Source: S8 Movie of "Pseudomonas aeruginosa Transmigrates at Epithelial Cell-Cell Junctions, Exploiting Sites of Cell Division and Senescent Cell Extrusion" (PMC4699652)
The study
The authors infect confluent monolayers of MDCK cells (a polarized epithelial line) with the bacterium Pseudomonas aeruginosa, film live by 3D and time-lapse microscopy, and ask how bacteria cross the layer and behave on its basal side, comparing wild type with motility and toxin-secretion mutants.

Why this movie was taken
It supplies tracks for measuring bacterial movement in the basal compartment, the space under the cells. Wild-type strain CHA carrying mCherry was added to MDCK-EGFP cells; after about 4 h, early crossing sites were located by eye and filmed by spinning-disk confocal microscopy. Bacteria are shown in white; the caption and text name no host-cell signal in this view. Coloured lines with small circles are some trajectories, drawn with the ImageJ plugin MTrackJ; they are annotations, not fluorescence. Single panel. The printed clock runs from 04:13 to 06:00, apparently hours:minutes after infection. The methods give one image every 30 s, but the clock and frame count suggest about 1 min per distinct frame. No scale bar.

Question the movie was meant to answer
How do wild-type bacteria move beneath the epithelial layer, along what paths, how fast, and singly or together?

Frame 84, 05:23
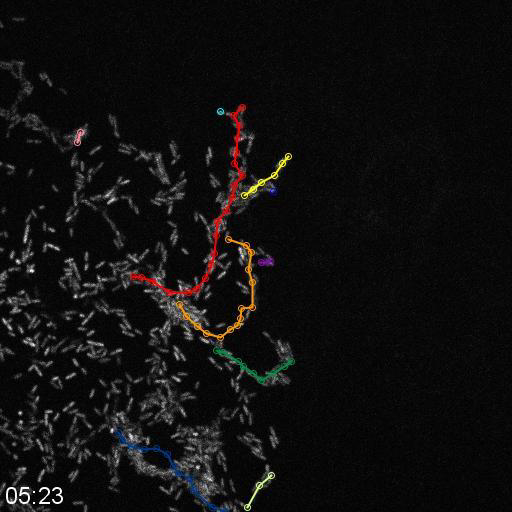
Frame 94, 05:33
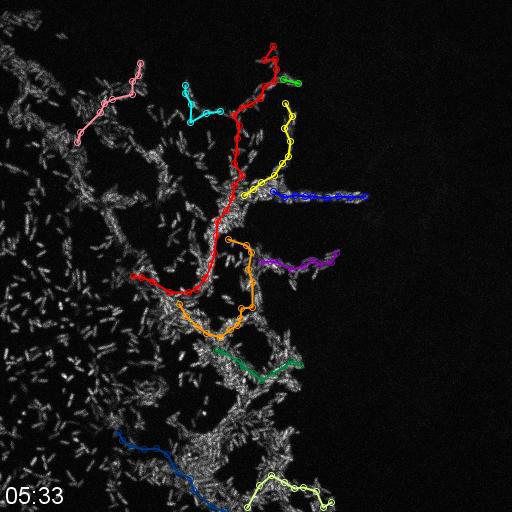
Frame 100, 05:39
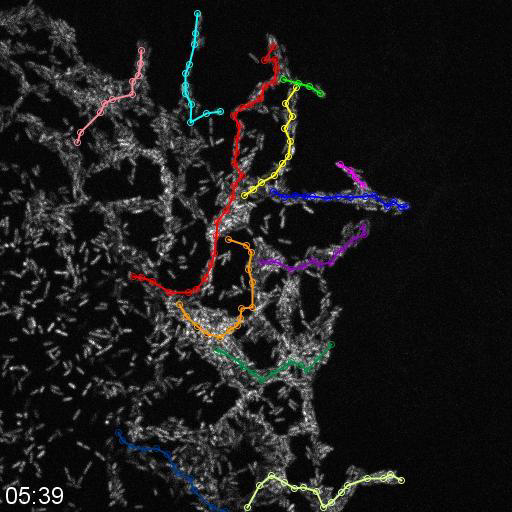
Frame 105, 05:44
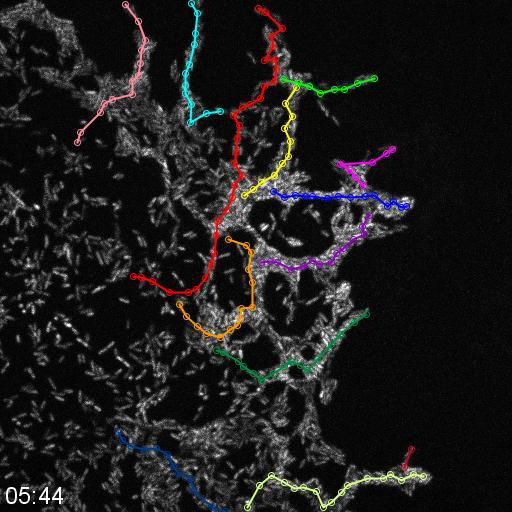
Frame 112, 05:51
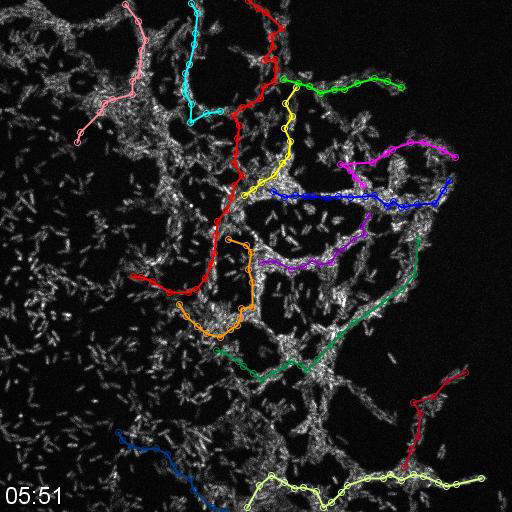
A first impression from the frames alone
A dense crowd arrives within minutes, then bare cell-sized gaps reopen inside it. Seen: bacteria are scattered here at 05:23, form a dense crowd by 05:26, and by 05:29-05:38 are bands around several nearly empty rounded gaps. Once bacteria occupy the space under a cell, one would expect it to stay accessible, yet it empties again. Inference: the host basal membrane may settle back and squeeze bacteria to the borders, the cell may pulse or contract, or bacteria may regroup along the borders. Settling need not involve new focal contacts, which did not return in the companion vinculin film. A focus shift could mimic part of this, but does not simply explain crowd and sharp empty gaps appearing side by side.

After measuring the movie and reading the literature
Bacteria briefly crowd under cells, then thin out
In one patch of one movie, bacteria under an infected cell sheet became densely packed within about five minutes and thinned to their earlier density within about eight, while a neighbouring band stayed dense; where they went and why is untested, because the movie shows no host cells and only one plane.

What cannot be tested comes first. The movie shows one plane, bacteria only, about one frame per minute. Whether the host cell pressed the bacteria out, whether they dispersed, or whether they left the plane is unknown. My one test of where they went came out against simple movement to the neighbouring area: as the core emptied, three of four surrounding sectors also lost signal, the fourth gained only a third of the core's loss, and the whole disc fell by about 30%. That fourth sector had been rising faster beforehand.

What is seen is one large event in one movie. A disc 100 pixels across went from 0.27 covered to 0.80 between frames 82 and 89 and back to 0.29 by frame 97, at all four thresholds; it is the largest fall among the discs tested. The rise is too fast for division. Image shifts are below a pixel, neighbouring rods stay sharp and equally bright, and no frame repeats, so this is not a global artefact.

The bare gaps are only partly as described. Of three boxes examined, one truly filled and emptied, one thinned to scattered rods, and one, the right half of the large gap, was never crowded. A smaller gap stayed partly open, and single rods remain inside the large one. The patch refilled completely by the end. About eight other candidates exist in this movie; of two inspected, one is clear and one may be movement out of plane. None of five other movies shows a cycle, but none could test it properly.

I favour a motile group entering the patch and dispersing, at only about 40%. Local movement out of plane, host settling, and brief attraction to a damaged cell remain open. Host settling has a basis in S3 Fig, where single bacterial imprints fill in once bacteria leave, but that is not a crowd and the host is invisible here.

The nearest known result opened is transient gathering at wounded airway cells within 2-5 minutes, dispersing by 15. What is left as new is a similar time course under a layer, in one patch. The source reports rafts, border paths and reversible dents, but not this cycle in Figs 3-5, S3, S4 and the text read. Figs 1, 2, 6 and S1, S2 and S5 Figs were not opened, as no calls remain. This is a modest lead for z-stacks with a membrane label, not evidence of host mechanics.

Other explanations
A. Bacteria rise and fall out of the optical section locally, about 23%. For: about 30% of the signal leaves the disc unaccounted for; core contrast fell from 1.07 to about 0.4 in the crowd, which packing, overlap or blur would all give; another site showed dim or end-on rods during clearing. Against: the neighbouring dense band stays in plane.
B. Host basal membrane lifts, then settles and squeezes bacteria out, about 20%. For: S3 Fig shows single-bacterium imprints filling in by +10 min and the text says geometry recovers; the pattern afterwards is stable (r=0.79, 0.62). Against: no host signal here; rods remain in the gap; 1 of 3 boxes was never crowded; the earlier pattern does not clearly return (r=-0.03 for frames 60-75 vs 92-97; 0.29 for 70-83 vs 92-97).
C. Flagellum-driven attraction to a dying or leaking cell, then dispersal, about 15%. For: similar time course at wounds (PMC4816407). Against or untested: no death marker, no intact layer above in that study.
D. Global focus, drift, repetition or display artefact, about 2%.

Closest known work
PMC4816407 (opened), nearest: P. aeruginosa gather at scratch-wounded airway cells, peak at 2-5 min, swim randomly again by 15 min, needing chemotaxis and flagella. Left as new: a similar rise and fall under a layer, in 1 patch, between bands, with no known trigger.
PMC4699652 (source, opened): same movie; rafts, junctional paths, reversible single-bacterium imprints; no crowd-and-thin cycle in the parts examined.
PMC5253354 (passages opened): edge rafts and a lattice of trails under agar; no host cells.
PMC10062669 (passages opened): review of radial basal spread.
PMC6703432 (search abstract only): twitching inside epithelial cells.

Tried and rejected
Local transfer of signal from core to surroundings: not supported (about 30% net loss; only 1 of 4 sectors gained, and it was gaining faster before). Tracking gaps as connected low-density areas failed. Pattern before versus after: r=0.29 (frames 70-83) above a shifted-image null (5-95%: -0.26 to 0.06), but r=-0.03 (frames 60-75) lies within it, so return of the same cell outlines is unproven. Rod brightness inside the gap: only 1-7 rods per frame. Frame-to-frame correlation in the core 0.09-0.30: cannot tell swimming from twitching. S6/S7 dense-to-sparse pixels were band movements between widely spaced frames.

